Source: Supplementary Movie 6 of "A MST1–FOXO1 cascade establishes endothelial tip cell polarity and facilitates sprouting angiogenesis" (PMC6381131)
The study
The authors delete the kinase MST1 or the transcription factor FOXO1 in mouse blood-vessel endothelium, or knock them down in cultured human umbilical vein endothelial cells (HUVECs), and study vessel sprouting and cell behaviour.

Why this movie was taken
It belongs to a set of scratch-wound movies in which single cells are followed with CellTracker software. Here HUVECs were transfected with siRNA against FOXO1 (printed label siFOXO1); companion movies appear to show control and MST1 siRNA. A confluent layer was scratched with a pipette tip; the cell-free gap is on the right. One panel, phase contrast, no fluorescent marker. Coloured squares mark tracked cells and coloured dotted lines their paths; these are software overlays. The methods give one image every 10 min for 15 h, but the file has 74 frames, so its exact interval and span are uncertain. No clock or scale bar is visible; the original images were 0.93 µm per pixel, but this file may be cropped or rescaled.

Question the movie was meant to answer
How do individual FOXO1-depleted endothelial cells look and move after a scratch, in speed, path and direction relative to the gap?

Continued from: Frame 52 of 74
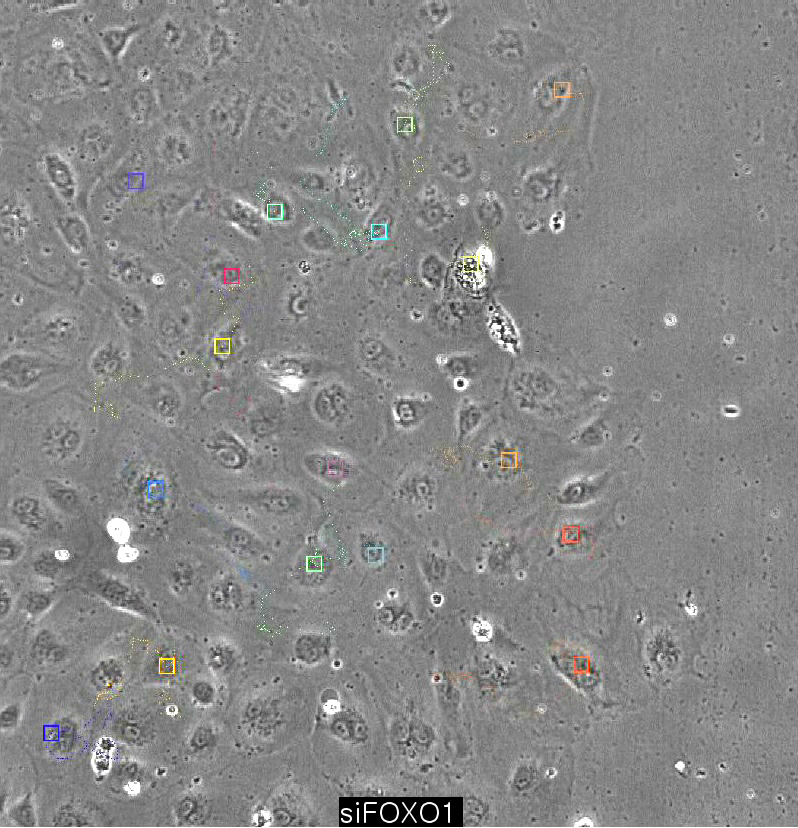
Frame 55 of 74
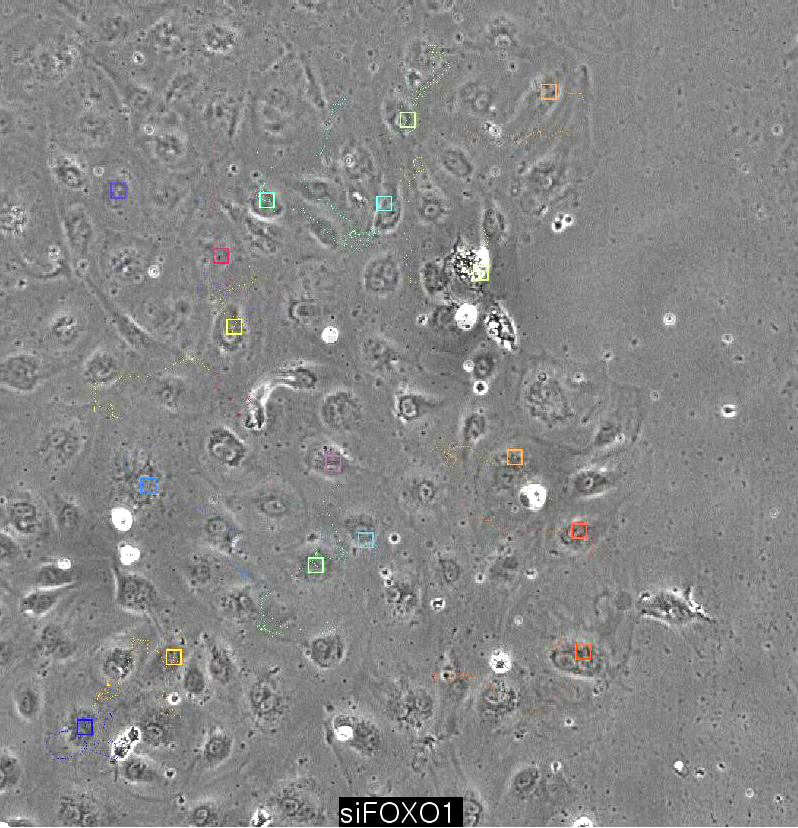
The FOXO1-depleted edge cells restart unevenly. The second-lowest tracked cell leaves its stall and, with the one above, creeps gapward. The uppermost cell slides back within its lamella and lengthens obliquely, so its respreading was temporary. The lowest puts out a thin process toward the gap, then loses it, becoming a shorter, broader cell shifted mainly along the wound. Its untracked neighbour, the cell farthest into the gap, keeps sliding the same way and by the end has reached a particle fixed on the bare surface, changing there from flat to narrow, bright and spiky. Contraction with adhesion to the particle would explain this, and some of the brightness is the particle itself.

Several neighbouring followers share this along-wound component, one of them moving steadily, so coupling is probably stronger here than my "no common heading" implied. They still diverge in whether they approach or leave the gap. Deep in the sheet, the longest marker step, gapward, partly reflects the marker recentring on its cell.

The two touching spheres edge apart without spreading, so division remains unproven. Other bright bodies appear briefly over intact cells, supporting drift.

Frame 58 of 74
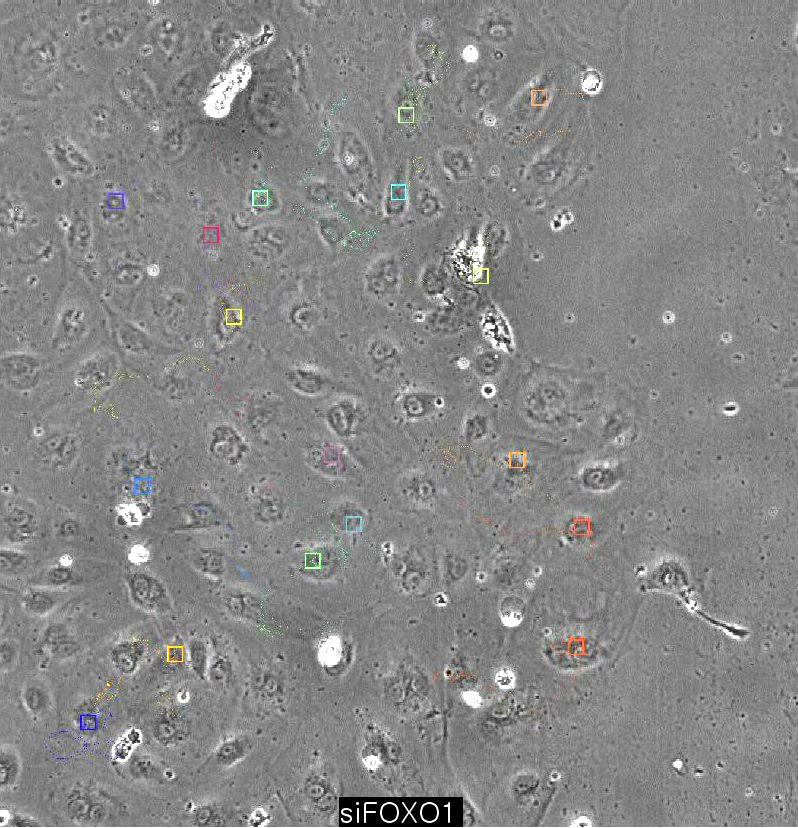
The foremost FOXO1-depleted cell, untracked, sends out a new process while held beside the particle it has met. Its bright, spiky body flattens until the nucleus shows, while a long process running past the particle lengthens obliquely into the gap and acquires a swollen tip. Because the tip advances, this is probably active protrusion. The body moves a little the other way, along the wound, so the process is not yet pulling it forward.

The tracked front cells are stalled: the lower three barely move and the uppermost slides back again.

Behind them, several followers shift along the wound the same way, two by steady steps. One of these also approaches the gap while others back away, and a deep cell goes the opposite way, so coupling looks local.

Far behind the upper margin, a large bright body with a knobbly, blebbed surface appears and then smooths, staying roughly in place; it is probably a rounding or dying cell. Of the two bright spheres deep in the sheet, the upper turns irregular and neither spreads, favouring a dying or detached cell over division.

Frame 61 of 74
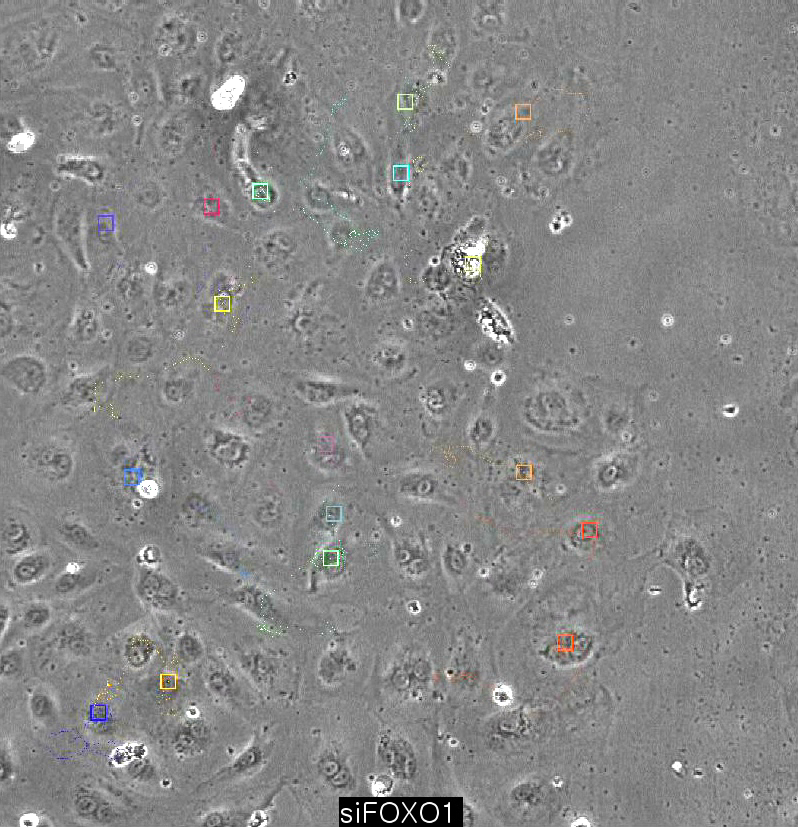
The foremost FOXO1-depleted cell, untracked, fails to convert its long process into a sustained advance. The process shortens sharply until it ends at the particle fixed in the gap, while the body creeps gapward and along the wound, away from it. A poorly anchored protrusion probably collapsed, leaving the cell tethered to the particle by a short, taut neck.

The tracked front cells remain near stall. The middle two edge slightly gapward and the lowest slips back, while the uppermost retreats and respreads from spindle to flat cell, its marker lagging the nucleus.

Several followers near the upper margin and mid-sheet shift along the wound the same way, but two deeper cells go the other way, one steadily. Two mid-sheet neighbours slide past each other along a bright contact, one gapward with a short process behind it, the other backward, so motility persists without shared polarity.

The two spheres separate further without spreading, and another vanishes from above an intact cell, again favouring detached cells.

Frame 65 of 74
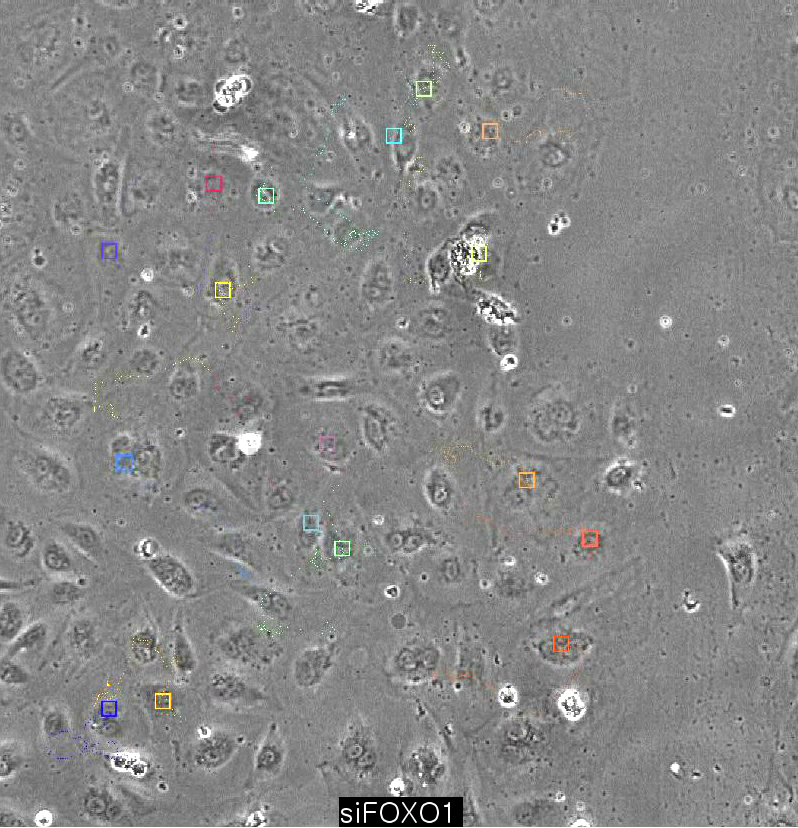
The foremost FOXO1-depleted cell, untracked, breaks its stall and advances into the gap. Its body starts slowly, then speeds up and keeps moving as a spindle, at first trailing a short tail toward the particle it had met. The particle stays behind, and by the end the tail no longer reaches it. The cell is already moving before that separation shows, so loss of this rear tether may sustain the advance but need not have triggered it.

The tracked front cells do not share this advance. The lower three barely move, and the uppermost seems to retreat far mainly because its marker catches up with a nucleus that had already slipped back; an untracked neighbour now holds the edge there. Contact with neighbours probably restrains the tracked cells, whereas the foremost cell still looks isolated. Across the gap, the opposite side of the wound begins to show as lamellae at the limit of the view.

Behind them, followers stay motile but divided: two near the upper margin move along the wound, one also gapward, while a deeper cell slides the opposite way. The mid-sheet neighbours that had slid past each other keep parting, one gapward early, the other steadily backward.

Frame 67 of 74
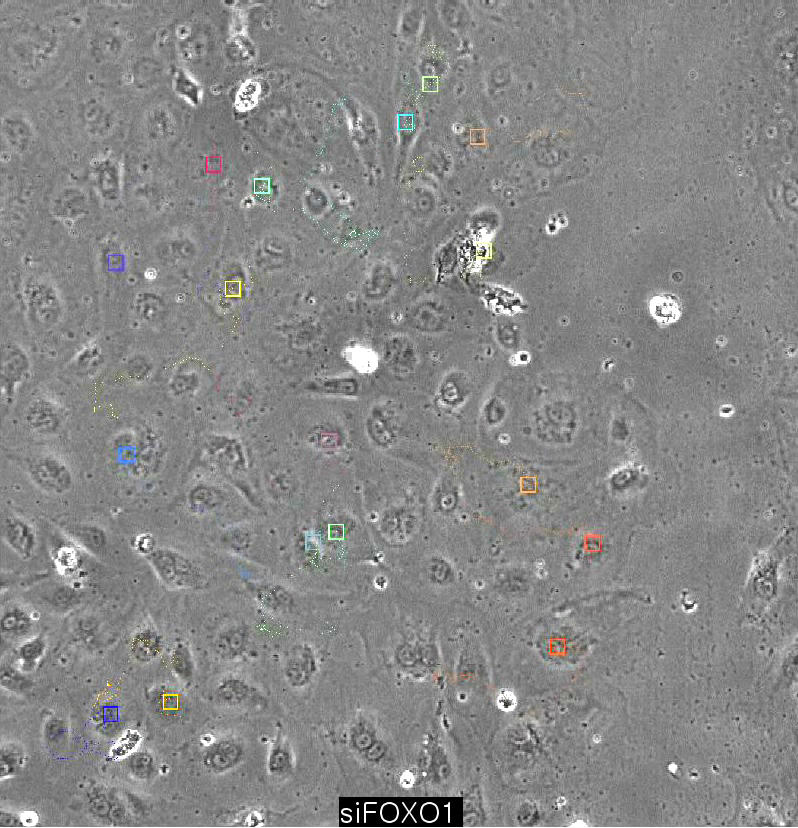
The foremost FOXO1-depleted cell, untracked, keeps its new polarity and continues at a steady pace obliquely into the gap. Its body broadens and puts out spiky processes at both ends as its remaining short tail is no longer distinct. Having left its rear anchor, it is probably rebuilding adhesions as it travels. It is now nearing cells of the opposite wound edge, which have come into view on the far side.

The sheet edge does not follow: the lower three tracked front cells barely move, and the uppermost retreats steadily. Front-cell depletion of FOXO1 therefore still permits migration, but persistence differs sharply between the isolated cell and those touching neighbours.

Followers near the upper margin mostly shift along the wound the same way, and an untracked one stretches into a long spindle late on, whereas a deeper cell goes the opposite way. Mid-sheet, two adjacent tracked cells slide past each other along the wound, while a narrow neighbour respreads into a broad, flat cell, as if an anchorage had released.

Several bright bodies jump or vanish, leaving intact cells beneath some, again favouring drift.

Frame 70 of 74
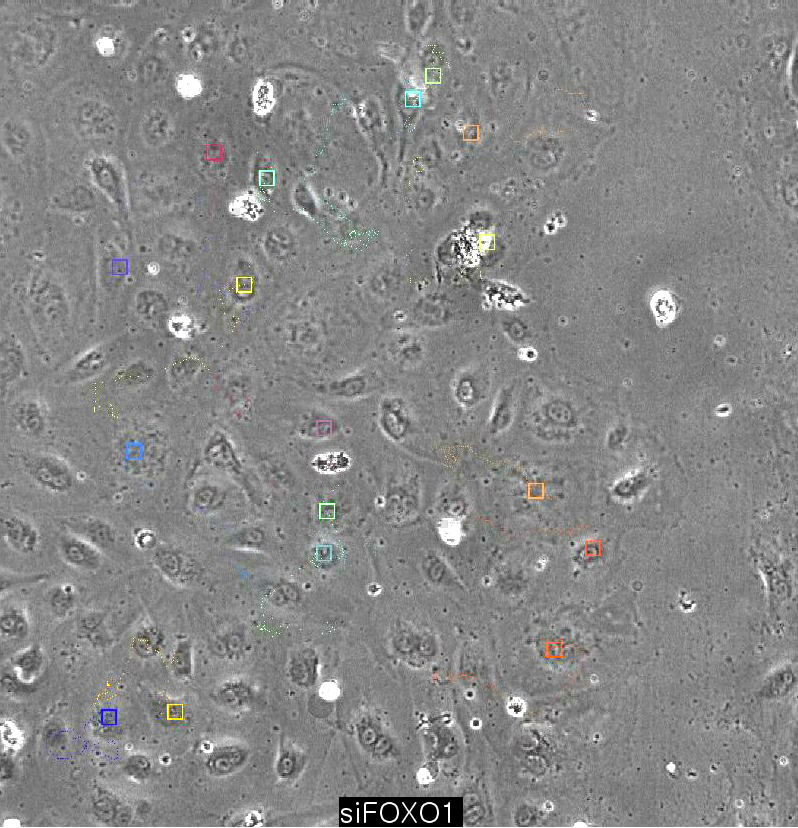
The FOXO1-depleted front cells are close to stall. The lower three shift only slightly, the second of the four tracked there from the top gapward, and the uppermost slips back again. Beside the lowest, a thin bright ridge fades as flat lamella shows in its place, so tension there has probably relaxed without carrying the cell body forward. The foremost untracked cell slows to a gapward creep and narrows back into a spindle, just as cells and lamellae of the opposite wound edge arrive beside it. Contact inhibition between the two fronts could explain the stop, although direct contact is not resolved.

Motility is now clearest behind the edge. Most followers near the upper margin move the same way along the wound, one in a long, steady run, and an untracked spindle beside it advances similarly, trailing a thin process. Shared direction among neighbours fits local coupling. Mid-sheet, the two adjacent tracked cells finish sliding past each other and part, one backward along the wound and the other slightly gapward, while a narrow cell moves gapward and widens until its nucleus shows. Depletion thus leaves the motor machinery working, but the heading is set locally.

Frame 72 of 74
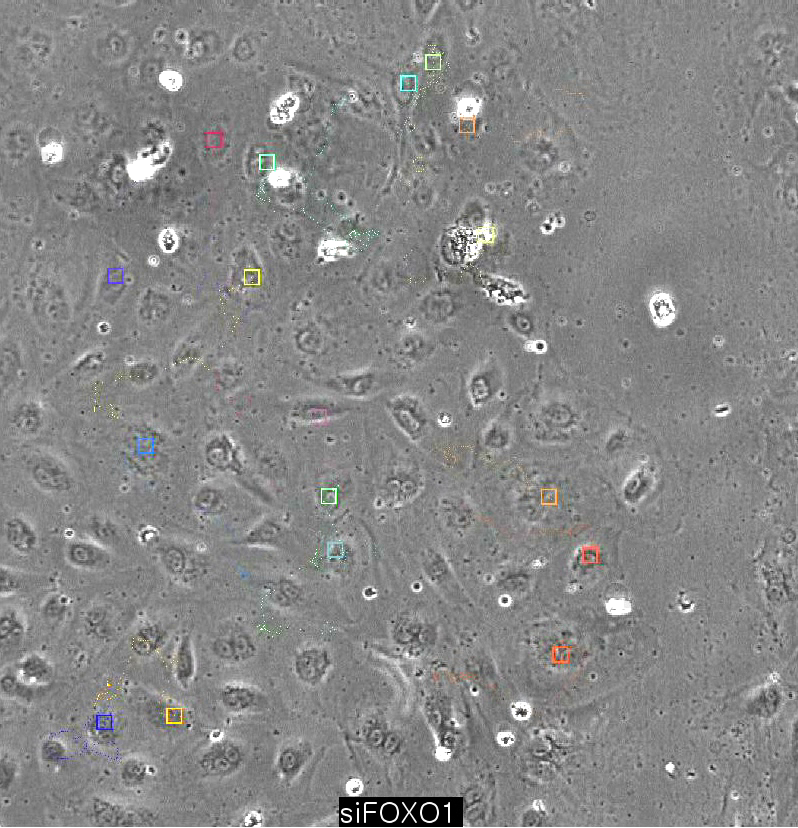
The FOXO1-depleted front cells partly restart. The second tracked cell from the top makes the longest gapward step at the margin and the lowest creeps the same way, while the cell between them slides mainly along the wound and the uppermost slips back slightly. The foremost untracked cell edges gapward but pulls in its rear and turns more parallel to the wound, so its run has not resumed. It now lies level with the advancing opposite edge, where a cell extends a process obliquely back across the gap, so two fronts are converging on the space it occupies.

Near the upper margin, several followers still shift along the wound together, supporting local coupling. Untracked spindles among them shorten and flatten, probably after rear release. Mid-sheet, one tracked cell lengthens along the axis toward the gap while its marker moves back and along the wound; two others creep gapward. An untracked spindle nearer the front slides the opposite way along the wound, mostly late, and becomes compact. Coordination thus remains regional. Bright bodies vanish over intact cells, again favouring drift.

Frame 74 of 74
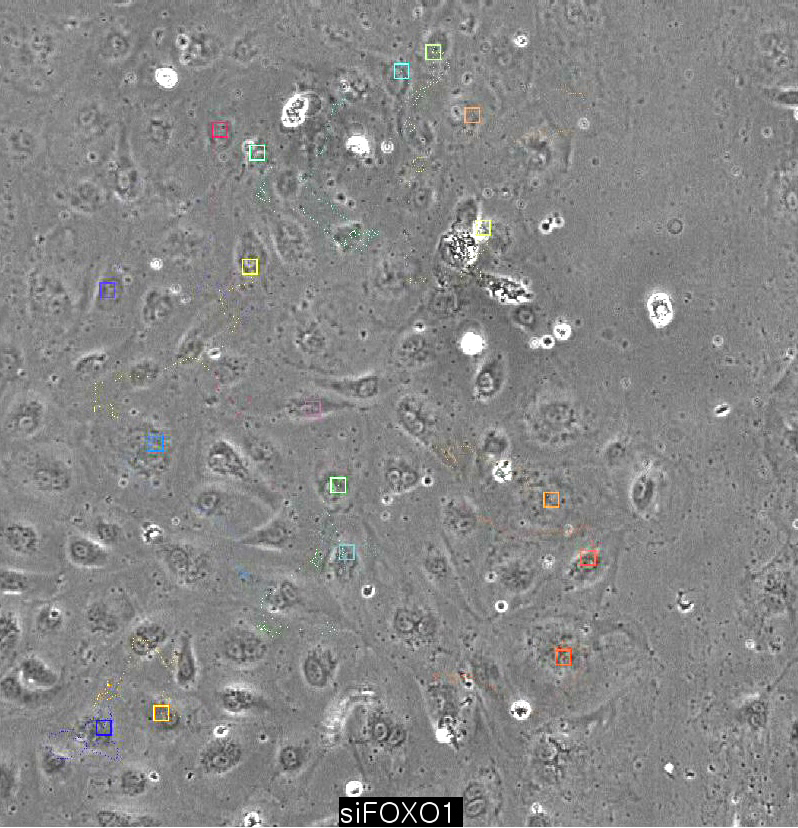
The FOXO1-depleted front cells end near stall. The lower three tracked there shift only slightly, and the uppermost moves mainly along the wound with a small gapward component. The lowest keeps a broad, round lamella reaching toward the gap, so it can spread without quickly pulling its body after it. The foremost untracked cell flattens until its nucleus shows, probably regaining adhesion without restarting its run.

Several followers near the upper margin move steadily along the wound the same way, while a deeper cell goes the opposite way. Three mid-sheet markers creep gapward, so coordination remains regional. Bright bodies again vanish over intact cells, supporting drift, but two granular ones by the upper margin and a lobed one farther behind it persist and are probably adherent dying cells.

The wound remains open but is narrowed from both sides, since cells of the opposite edge now occupy its far border. FOXO1-depleted cells keep protrusion, contraction and repolarisation, but advance intermittently with mixed headings. Whether depletion causes this needs comparison with control cells.

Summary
Endothelial cells at a wound close it by spreading lamellae, gripping the substrate, pulling the body forward and releasing the rear, while junctions transmit force to followers. No clock is visible. Every fourth step in the file is nearly twice as large, as if one image in five was dropped; at 10 min per image the movie would then span about 15 h, as the methods state. FOXO1-depleted edge cells had lamellae by frame 1 and until about frame 48 advanced bodies and margin together, the middle and lower margin gaining roughly 80–120 pixels. Two of the lower three tracked front cells then nearly stalled; the third kept advancing. The uppermost advanced until about frame 36, then retreated past its start while an untracked neighbour held the edge. Cells repeatedly stretched into spindles and respread, probably as anchorages failed. One follower almost certainly divided (frames 7–9); several others contracted into bright bodies without visible daughters, probably dying. One isolated untracked cell met a stuck particle, left it and ran on until about frame 67, then slowed as the opposite wound edge entered the view. The gap narrowed but remained open.

The field drifts about 25 pixels away from the gap, so raw tracks understate gapward progress; the uppermost cell's late retreat is much larger than that.

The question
FOXO1-depleted cells look flat and polygonal or spindle-shaped, and can switch between these forms. They move intermittently. The three lower tracked front cells ended about 120–137 pixels gapward, or 145–162 after drift correction, with fairly direct paths through frame 48. The uppermost reversed, so edge position does not guarantee persistence. Net distance over path length was 0.16–0.64 for the four. Followers take bent paths: some approach the gap, others retreat, and many travel along the wound (frames 34, 48, 65 and 74).

In the control movie the cells are longer, denser and aligned toward the gap, which nearly closes. Six front cells there moved about 180–340 pixels gapward with ratios of 0.63–0.90. In the MST1-siRNA movie front cells moved 3–122 pixels with ratios of 0.02–0.52. FOXO1 depletion thus goes with shorter, less direct movement than control, resembling MST1 depletion. This is one field per condition, with different density, unverified scale and marker recentring, so it is a comparison, not proof; true speeds cannot be given.

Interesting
First, followers share an along-wound heading that can reverse. Tracked cells near the upper margin move one way in the first half and back in the second; from frame 48 to 74 most tracked followers move that same later way. Stuck debris barely shifts along this axis, so I am fairly sure the motion is real, although one of these markers ends on a granular body rather than a live cell. It could mean junctional streaming that competes with wound guidance. Velocity correlation maps with and without VE-cadherin blockade would test this.

Second, the isolated cell shows what contacts may do. It paused while attached to the particle, put out and lost a process (frames 55–61), was already moving when its tail left the particle (frames 62–65), and slowed beside the opposing front. Tether release and contact inhibition are both plausible causes, neither shown. Paxillin imaging with traction microscopy, laser-cutting tails, or a wider, cleaner gap would test them.

Third, two granular bodies persist where the upper margin lags and shift along the wound with nearby cells. They may be dying cells obstructing the edge, or remnants being carried or engulfed; I am unsure. Annexin V and membrane labels, plus removing the bodies, would distinguish these.

